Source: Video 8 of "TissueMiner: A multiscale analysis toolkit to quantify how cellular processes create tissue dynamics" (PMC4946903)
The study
The authors built software that stores and analyses segmented, tracked cells from long time-lapse movies of epithelia. They demonstrate it on the developing Drosophila pupal wing, comparing cell behaviour in wing veins and in the regions between them.

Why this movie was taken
It demonstrates one of the display tools, an overlay of cell generation on the wing. The fly carries Ecad::GFP (knock-in), which outlines the cells (grey), and was kept at 25°C; no mutation or treatment is mentioned. Each tracked cell is filled according to its generation, counted from the root of its lineage tree: 0 dark grey, 1 white, 2 red, 3 green, above 3 light grey. A division gives both daughters the next number. Cells near the edge of the segmented area may be left out of the analysis. Single panel, with the key at right. The red clock runs from 0.0 to 16.9 h over 201 frames, about 5 min apart; it counts movie time, and the pupal age at 0 h is not given in the caption. No scale bar is visible.

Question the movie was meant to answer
Where and when do cells divide in the wing, how many times, and is there any spatial pattern?

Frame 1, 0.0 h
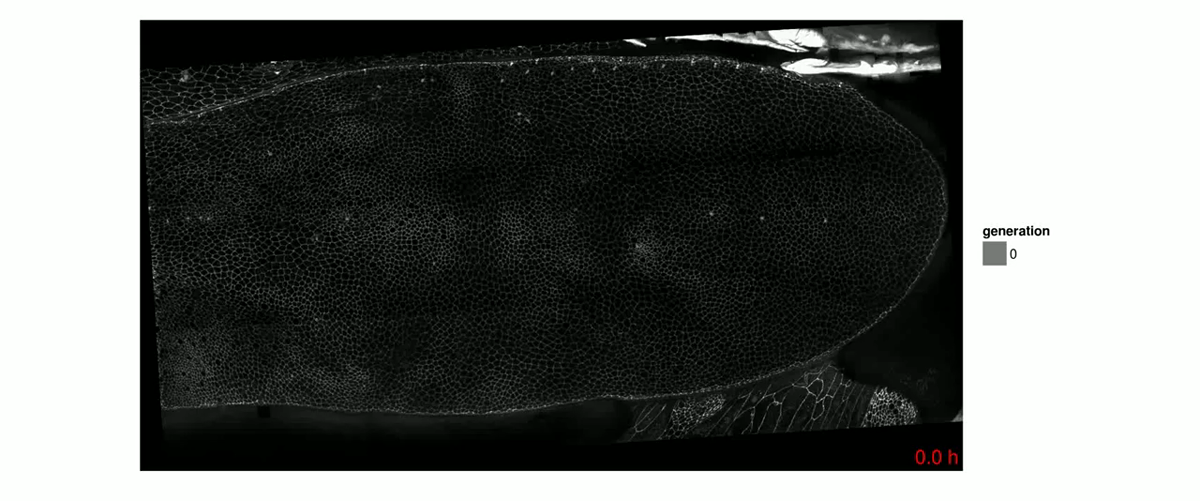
The pupal wing of Drosophila is a flattened sac of two epithelial sheets, and here we look onto the apical junctions of one of them. Ecad::GFP marks the adherens junctions, where E-cadherin couples each cell to its neighbours and to their contractile actomyosin, so the network shows every cell outline. The blade runs from the hinge side to the rounded distal tip. Bright small cells along one margin, and a few spaced along the midline, are probably sensory organ cells of the anterior margin and of vein L3.

In other pupal wing studies, many cells pause in G2 after disc growth, then complete a last round or so of division while hinge contraction and distal anchoring to the cuticle stretch the blade. Cells divide, exchange neighbours and change shape together. This movie asks where and when those divisions occur, and how often in each lineage.

At 0 h the sheet is continuous, made of irregular polygons of uneven apical size, not yet the regular hexagonal packing known from later stages. Every cell is generation 0, the key's only entry. That sets the start of counting; these cells already descend from many larval divisions. Veins cannot yet be reliably told from intervein regions.

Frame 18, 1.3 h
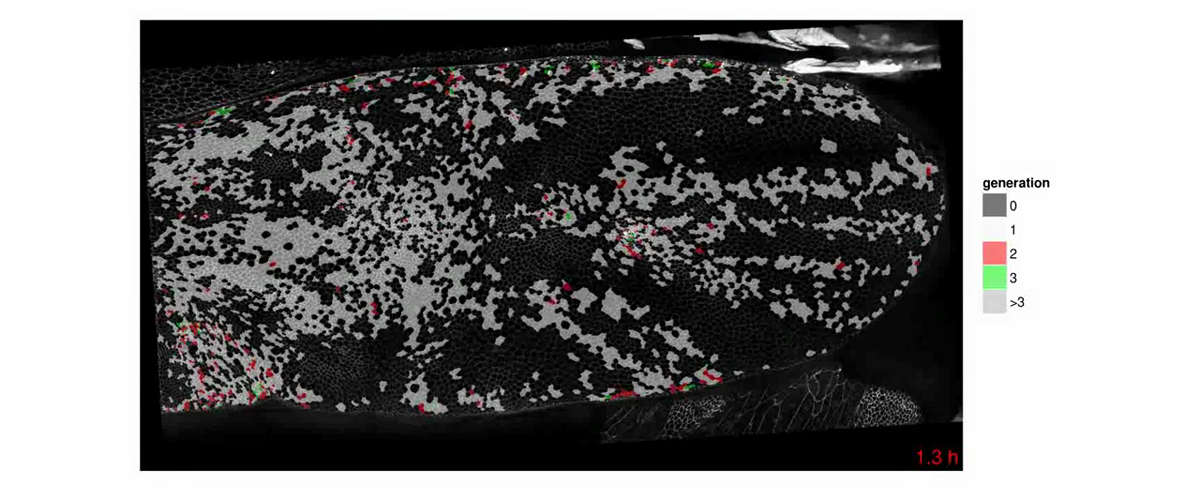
Cells across the blade enter mitosis over little more than an hour. The first generation 1 cells are scattered and often paired, as sister cells would be. Later divisions fill in around them, until much of the proximal blade is generation 1. Distally, dividing cells form proximodistal bands separated by territories still at generation 0, so timing is regional. The bands may follow the prospective vein and intervein pattern, but I cannot assign them yet.

Such speed suggests many cells were waiting in G2 with replicated DNA, needing only Cdc25/String to activate Cdk1. This movie shows neither.

Generations 2 and 3 appear within about 0.6 h, and the key lists >3 by 1.1 h, far too fast for full cycles. These calls cluster along the margins and in the crowded proximal-posterior corner, so most are probably segmentation or tracking errors. A few along proximal L3 coincide with the presumed sensory cells, whose lineages do divide repeatedly.

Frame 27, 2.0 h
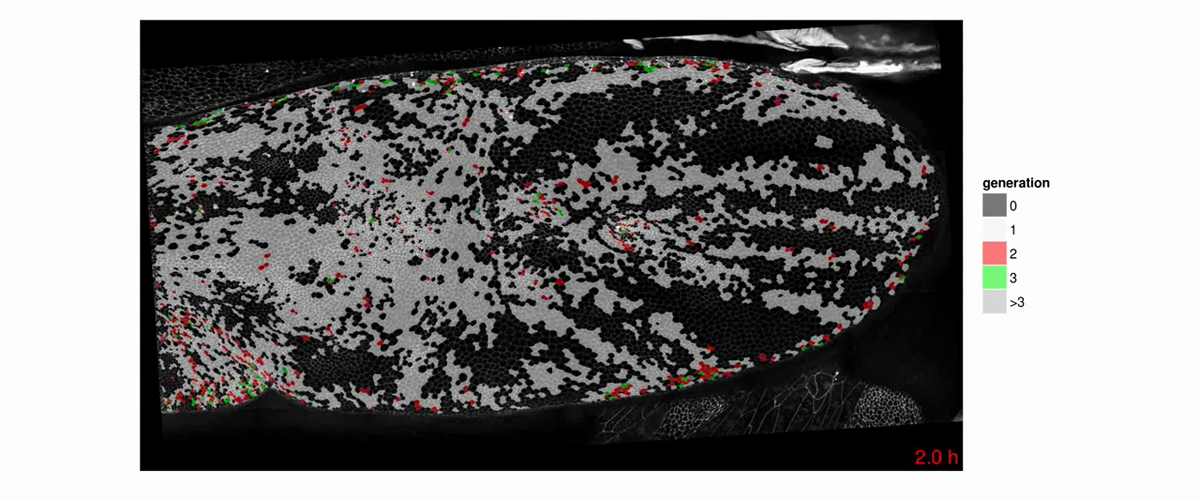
The proximal blade is nearing the end of its first recorded round of division, while the distal blade lags. Between 1.3 and 2.0 h, proximal generation 0 cells dwindle to scattered remnants within a nearly continuous generation 1 sheet. Small-celled patches toward both margins hold out. The distal bands thicken and merge in places as nearby cells divide, but long generation 0 territories persist between them. Neighbours probably share patterned cues that release G2 arrest. Earlier work suggests signals from veins may help pattern these divisions [PMC4574473], so a travelling wave is not needed to explain this.

Generation 2 and 3 calls increase along the margins, in the proximal-posterior corner and in mid-blade clusters. Some presumed sensory lineages could contribute, but under 2 h from generation 0 remains short for repeated cycles. A narrow transverse row of generation 0 cells crosses the mid-blade where the two regions meet. Its cells drop out a few at a time as they divide, so it is probably a genuine strip of late dividers.

The posterior outline near the hinge, straight at 0 h, now dents inward into a notch, and the base of the blade slides toward the hinge. This fits the start of hinge contraction; no force is measured.

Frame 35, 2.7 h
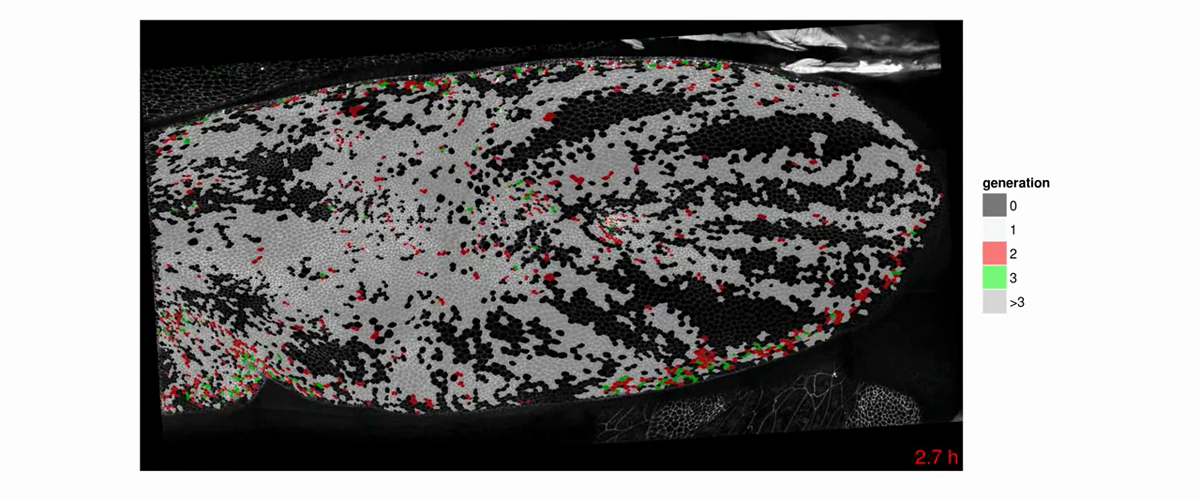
The blade cells are completing one round of division by steadily using up their undivided territories. From 2.0 to 2.7 h, the large generation 0 patch in the posterior mid-blade breaks into islands, and distal territories narrow as the generation 1 bands between them widen and join. New divisions appear along the edges and also inside the patches, so a signal passed strictly from neighbour to neighbour is not required. More likely, cells with similar positional cues leave G2 at staggered times. The longest distal strips and two small-celled proximal patches remain slowest.

The early-dividing proximal sheet stays mostly generation 1, which suggests that most of its cells do not re-enter mitosis at once. Generation 2 and 3 calls instead increase along the posterior-distal margin, where curvature makes tracking least reliable, so extra cycles there are unproven. The transverse mid-blade row also breaks up into generation 1, as late dividers would.

The posterior notch near the hinge deepens quickly, and the base of the blade keeps sliding proximally while cells near the tip move less. The blade is therefore already being stretched along its proximodistal axis while it divides, as hinge contraction against distal attachment would do.

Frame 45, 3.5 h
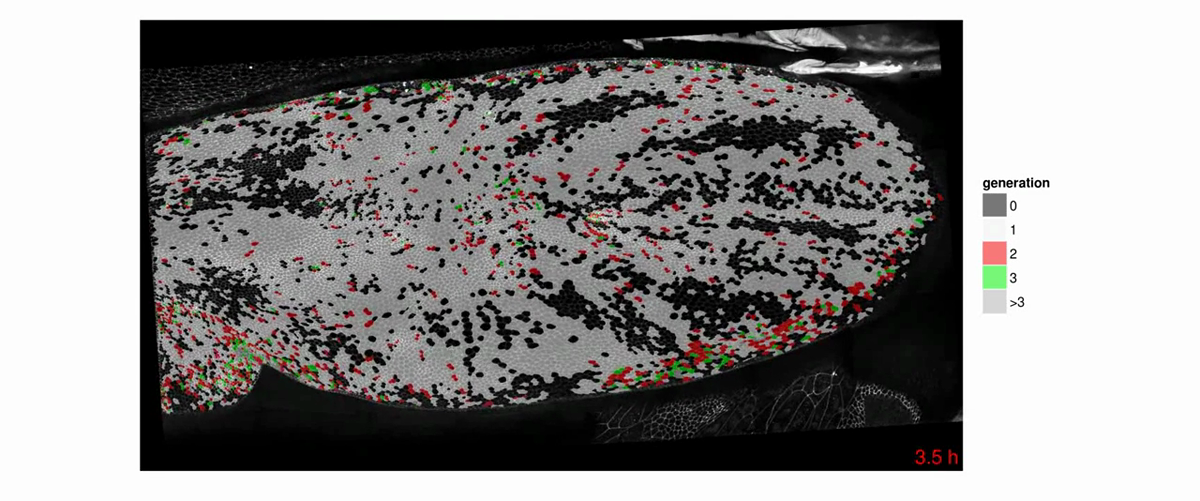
The distal blade is catching up: cells in its undivided territories keep entering mitosis, from both the edges and the interior. The posterior-distal block is pierced by new generation 1 cells and breaks apart, while the anterior and midline strips thin into chains. Loss is gradual, which fits staggered release from G2 rather than one synchronous trigger. The two small-celled proximal patches change little, so these cells seem to be held back by local conditions, or not to divide at all.

More small generation 2 groups, some paired like sisters, appear inside the distal generation 1 sheet. Scattered away from the margins, these are better candidates for true second divisions, although isolated tracking errors remain possible.

The mid-blade cells also drift slightly toward the hinge while the tip stays nearly fixed. That would fit hinge contraction pulling against distal attachment to the cuticle, as known from other pupal wing work; no force is measured here.

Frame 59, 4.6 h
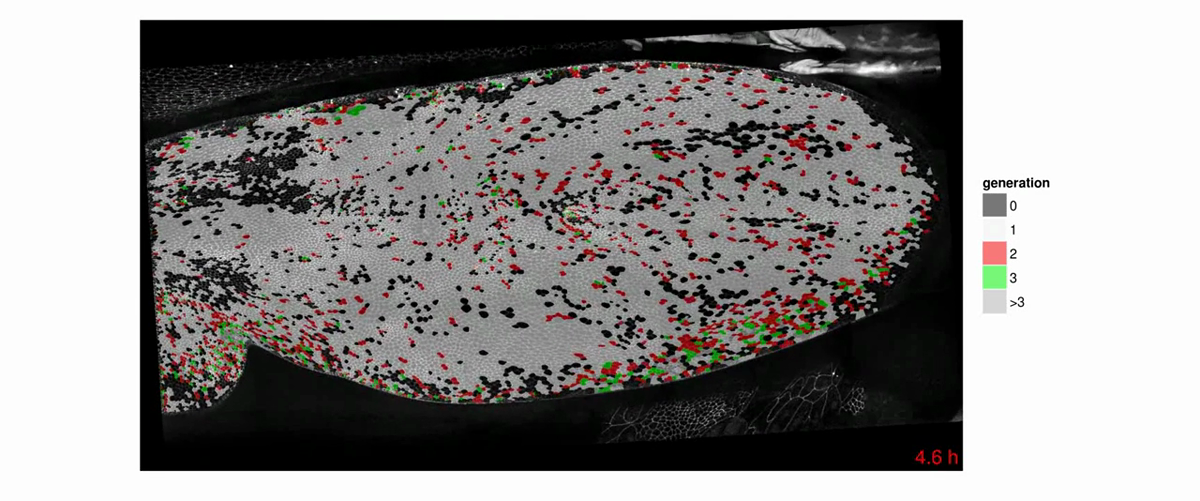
The distal blade has now nearly completed its first recorded division. Its undivided territories dissolve steadily between 3.5 and 4.6 h: the large posterior block and the oblique strip beside it break into scattered single cells and small groups, while the anterior strip and the thin midline row last longest. Loss from inside as well as from the edges again fits staggered G2 release. The two proximal small-celled patches barely shrink, so their cells are not simply following the distal schedule a little late.

Generation 2 pairs and clusters become more frequent inside the distal sheet, especially late in the interval. Some are probably true second divisions. Others could be late first divisions counted as second because of an earlier false call, and the crowded posterior margin remains unreliable.

The posterior notch near the hinge shifts proximally. Cells just inside the tip continue a slow proximal slide, moving only about a third as far as cells at the base of the blade. The sheet is thus lengthening under the pull rather than moving as one piece. Continued hinge contraction against distal attachment would explain this; no force is measured.

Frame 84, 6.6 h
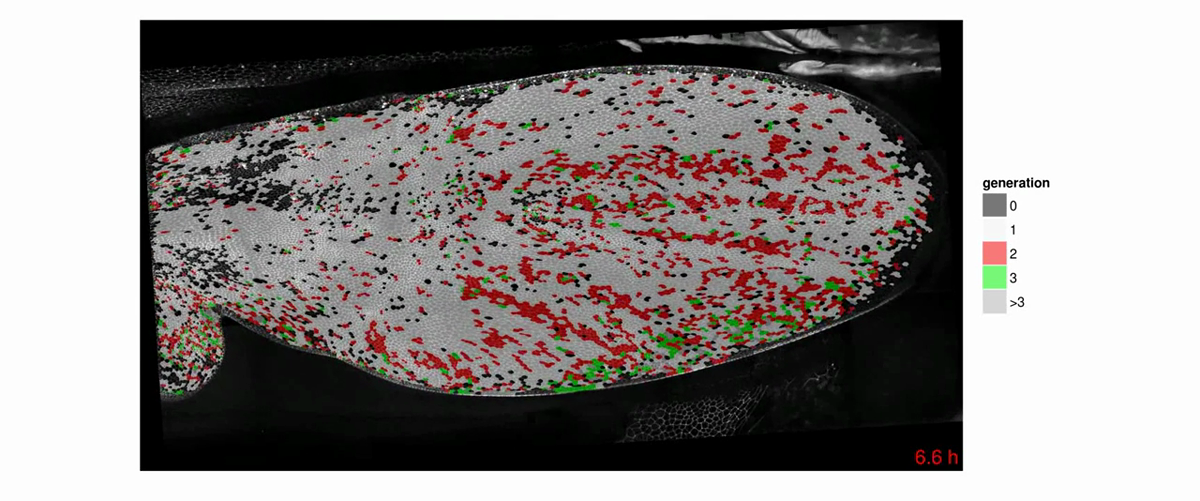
The distal blade begins a second recorded round of division, and it is strongly patterned. Generation 2 cells, still scattered at 4.9 h, multiply and link by 6.0 h into proximodistal bands on both sides of the midline and an oblique posterior band, which keep filling to 6.6 h. Such coherent growth makes true second divisions likely, weakening my late-miscount explanation. These bands arise some 4 to 5 h after the first distal generation 1 bands, a plausible short cycle.

Most of the proximal sheet, which also divided early, stays generation 1. Time since the last mitosis is therefore not sufficient; position probably decides which cells re-enter the cycle. The orientation suggests vein-intervein patterning, still unassigned. Generation 3 patches beside the posterior margin may be the same round counted one too high.

The hinge notch shifts further proximally and the proximal blade narrows, consistent with continuing hinge contraction. The proximal undivided patches persist, the posterior one thinning and drifting with this flow, so its losses need not all be divisions.

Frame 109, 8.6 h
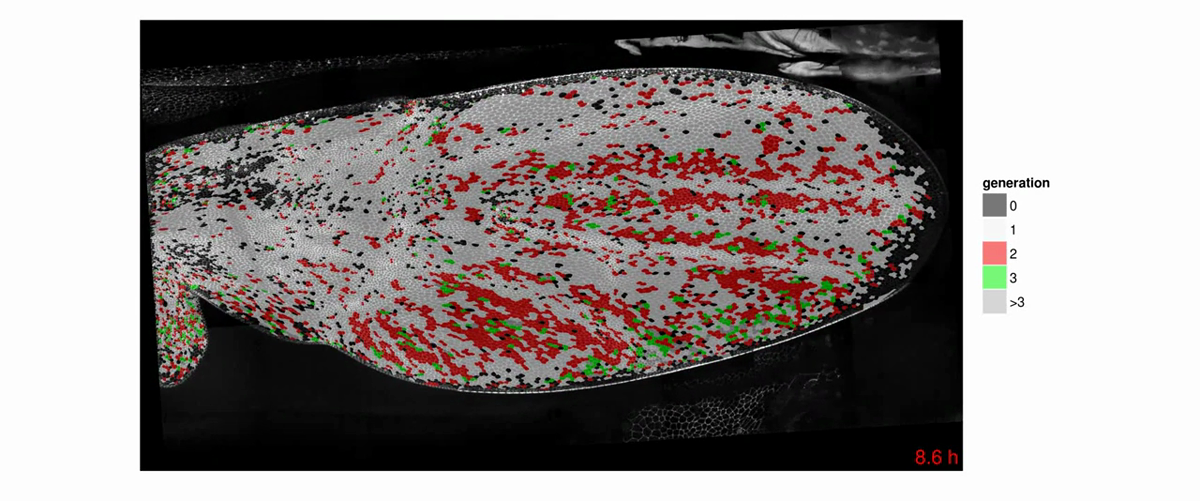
The second division round now spreads strongly into the posterior blade. Between 6.6 and 7.7 h, generation 2 streaks there multiply and join into a broad block, then fill in more slowly to 8.6 h. The bands beside the midline change less, thickening mainly early on, so these cells appear to have started sooner and to be nearing completion.

The bands now look sharper because narrow generation 1 strips persist between them. These strips run proximodistally, converge proximally like wing veins, and become lines of brighter, more closely spaced Ecad::GFP junctions; a short bright line in the posterior blade is probably the posterior crossvein. They are therefore very likely prospective veins whose cells are constricting apically. Their cells are not exempt from the second round, but they enter it less: roughly a tenth to a quarter of each strip is generation 2 or higher, against nearly 40% of the tissue beside them. Much of the anterior blade also stays generation 1, so this cannot be a simple vein-intervein rule. Generation 3 cells scattered inside the posterior block are too recent to prove a third round.

The hinge notch keeps moving proximally, and the proximal undivided patches drift with it and loosen into streaks, as flow and neighbour exchange would produce, alongside some late divisions.

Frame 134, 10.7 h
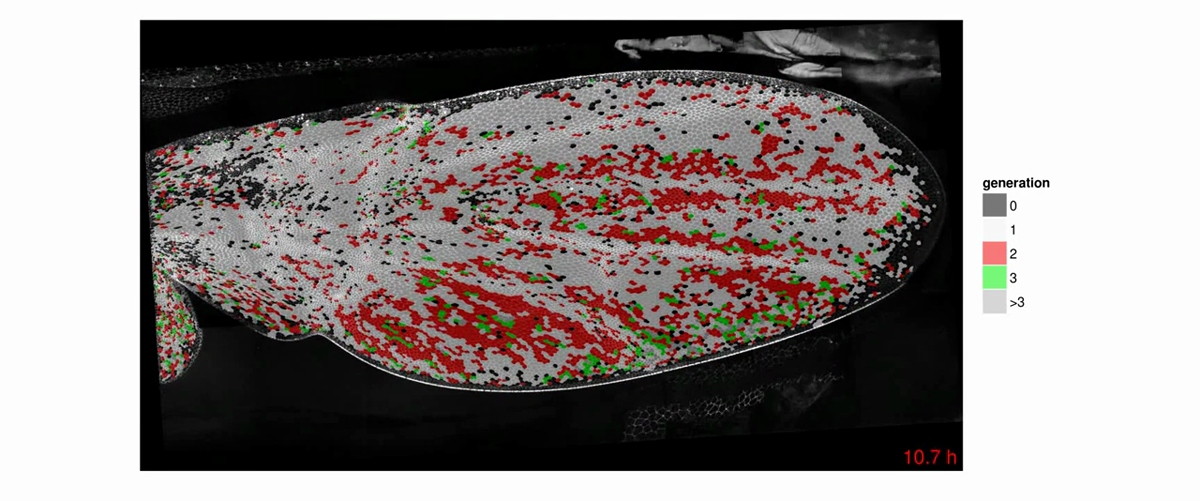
Proliferation is winding down, and most blade cells now appear to be leaving the cell cycle. The proximal-posterior generation 2 block still fills in and becomes more continuous, mainly before about 9.6 h. The bands beside the midline barely change between 8.6 and 10.7 h. Generation 3 cells stay scattered or clustered near the posterior margin, with no coherent third round, so two recorded divisions look like the limit for most of these lineages. By the clock on companion movies of this wing, 10.7 h is about 26 h after puparium formation; other work places permanent cell-cycle exit near 24 h [PMC5155522]. No cell-cycle marker is shown here.

The narrow generation 1 strips persist, which supports most prospective vein cells having stopped after one division rather than lagging. Undivided cells survive in the hinge patches, and also in small groups along proximal L3 and around a bright cell between L3 and L4, probably the anterior crossvein sensillum. Many of these probably will not divide.

With few new divisions, remodelling dominates. The first posterior notch has moved almost out of view proximally, and a second indentation forms between a rounded hinge lobe and the blade. The base of the blade still flows proximally, but the outer tip hardly moves, consistent with continued hinge contraction against distal attachment.

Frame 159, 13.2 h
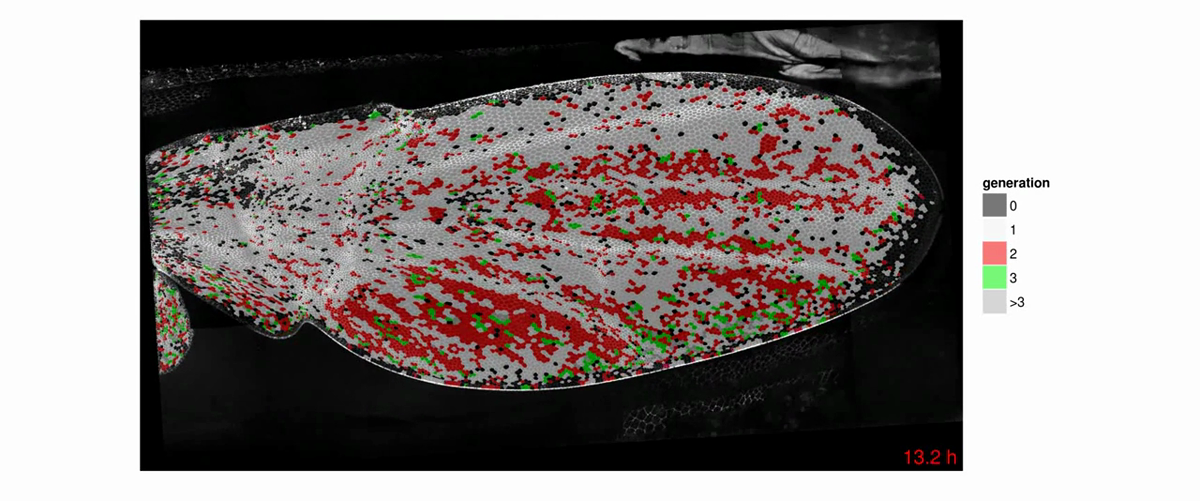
The blade has now essentially stopped proliferating, and its division pattern is carried along as a nearly fixed record of lineage. From 10.7 to 13.2 h the generation 2 bands and the posterior block keep almost the same members and outlines, with only scattered additions and no coherent third round. Undivided cells near the hinge and around proximal L3 also persist 2.5 h after division died down elsewhere, which strengthens the idea that most are staying out of mitosis rather than running late.

Tissue flow continues without proliferation, but mainly in the proximal wing. The base of the blade and the new notch beside the hinge lobe move toward the hinge, and the notch sharpens into a fold, while the L3 sensory cells in the mid-blade and the distal tip barely shift. Earlier measurements likewise found that tissue shear dies away distally first and proximally last [PMC4574473]. Continued hinge contraction would explain the remaining flow, although no force is measured here.

The bright lines of closely spaced junctions gain a little more contrast and then level off. Smaller apical areas would concentrate Ecad::GFP this way, so apical constriction of the prospective vein cells is probably nearing completion.

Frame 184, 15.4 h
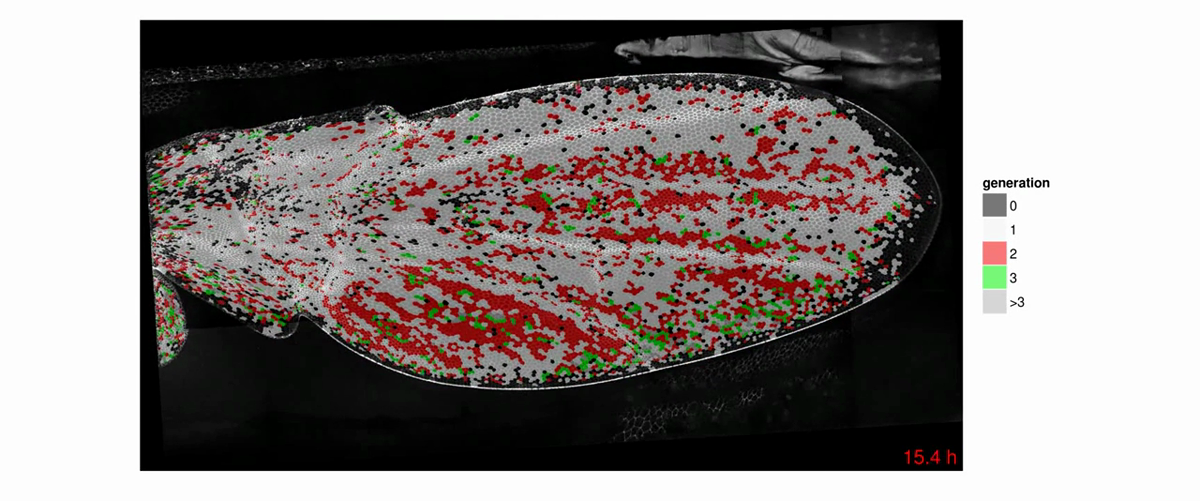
The blade cells are now almost entirely out of mitosis, and the sheet's remaining change is slow reshaping. From 13.2 to 15.4 h the generation 2 bands and the proximal-posterior block keep nearly the same members. The few new generation 2 and 3 calls lie mostly among the crowded cells at the hinge and margins, where tracking errors are likely.

The notch beside the hinge lobe still creeps proximally, but only slightly, while the tip hardly moves. Flow is slowing even at the base of the blade, perhaps as hinge contraction weakens or is balanced by tension in the distally anchored blade; no force is measured. The undivided hinge cells survive as small clusters and streaks, so quiescence remains the best reading.

The bright junction lines of the prospective longitudinal veins and of the posterior crossvein, already present, hold their course and no longer gain contrast. Visible vein pattern is thus essentially set, and it is maintained without further division.

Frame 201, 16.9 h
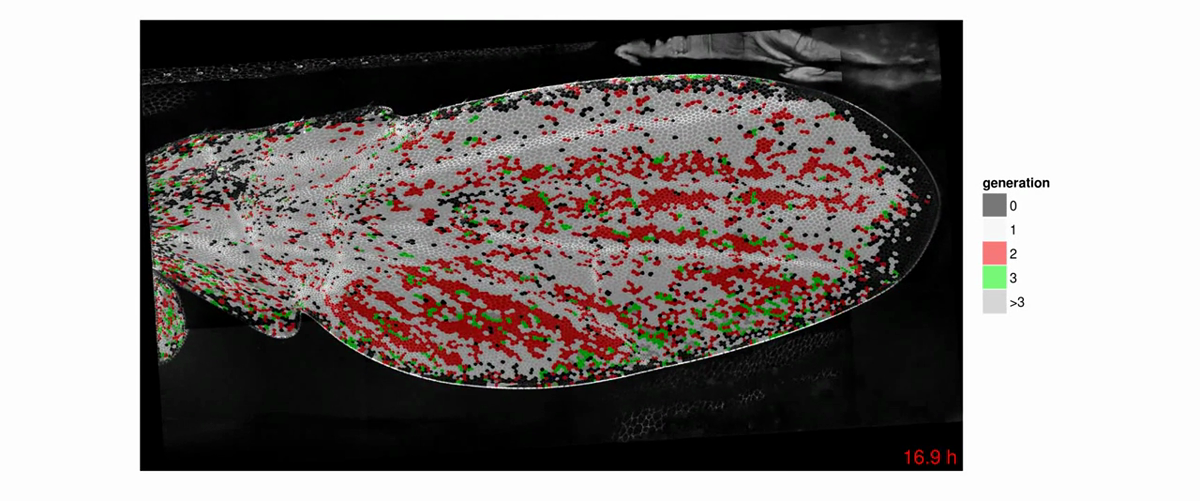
The blade ends the movie as a non-dividing sheet. Over the last 1.5 h the same generation 2 clusters keep their members and neighbours in the distal blade, so cell rearrangement there is now slow too. The tip and hinge notch scarcely move, consistent with hinge pull and distal anchorage nearing balance. The few generation 3 cells appearing along the anterior margin are probably tracking errors.

Distal cells look fairly even and compact, unlike the uneven polygons at 0 h. A companion map of this wing's cell packing shows hexagons covering about 70% of the distal blade, up from about 45% at the start, with little change in this interval. The same tracked stretch of L3 is about a third longer than at 0 h, mostly because its base was drawn proximally.

The final map suggests most blade lineages divided once, while bands beside L3, a band along distal L4 and much of the posterior blade divided twice. A coherent third round never appeared. Most prospective vein cells stopped after one division, though a tenth to a quarter of each strip reads generation 2 or more; the tie to vein fate is a guess. The key's 1 and >3 fills look alike, so that reading rests on their earlier history.

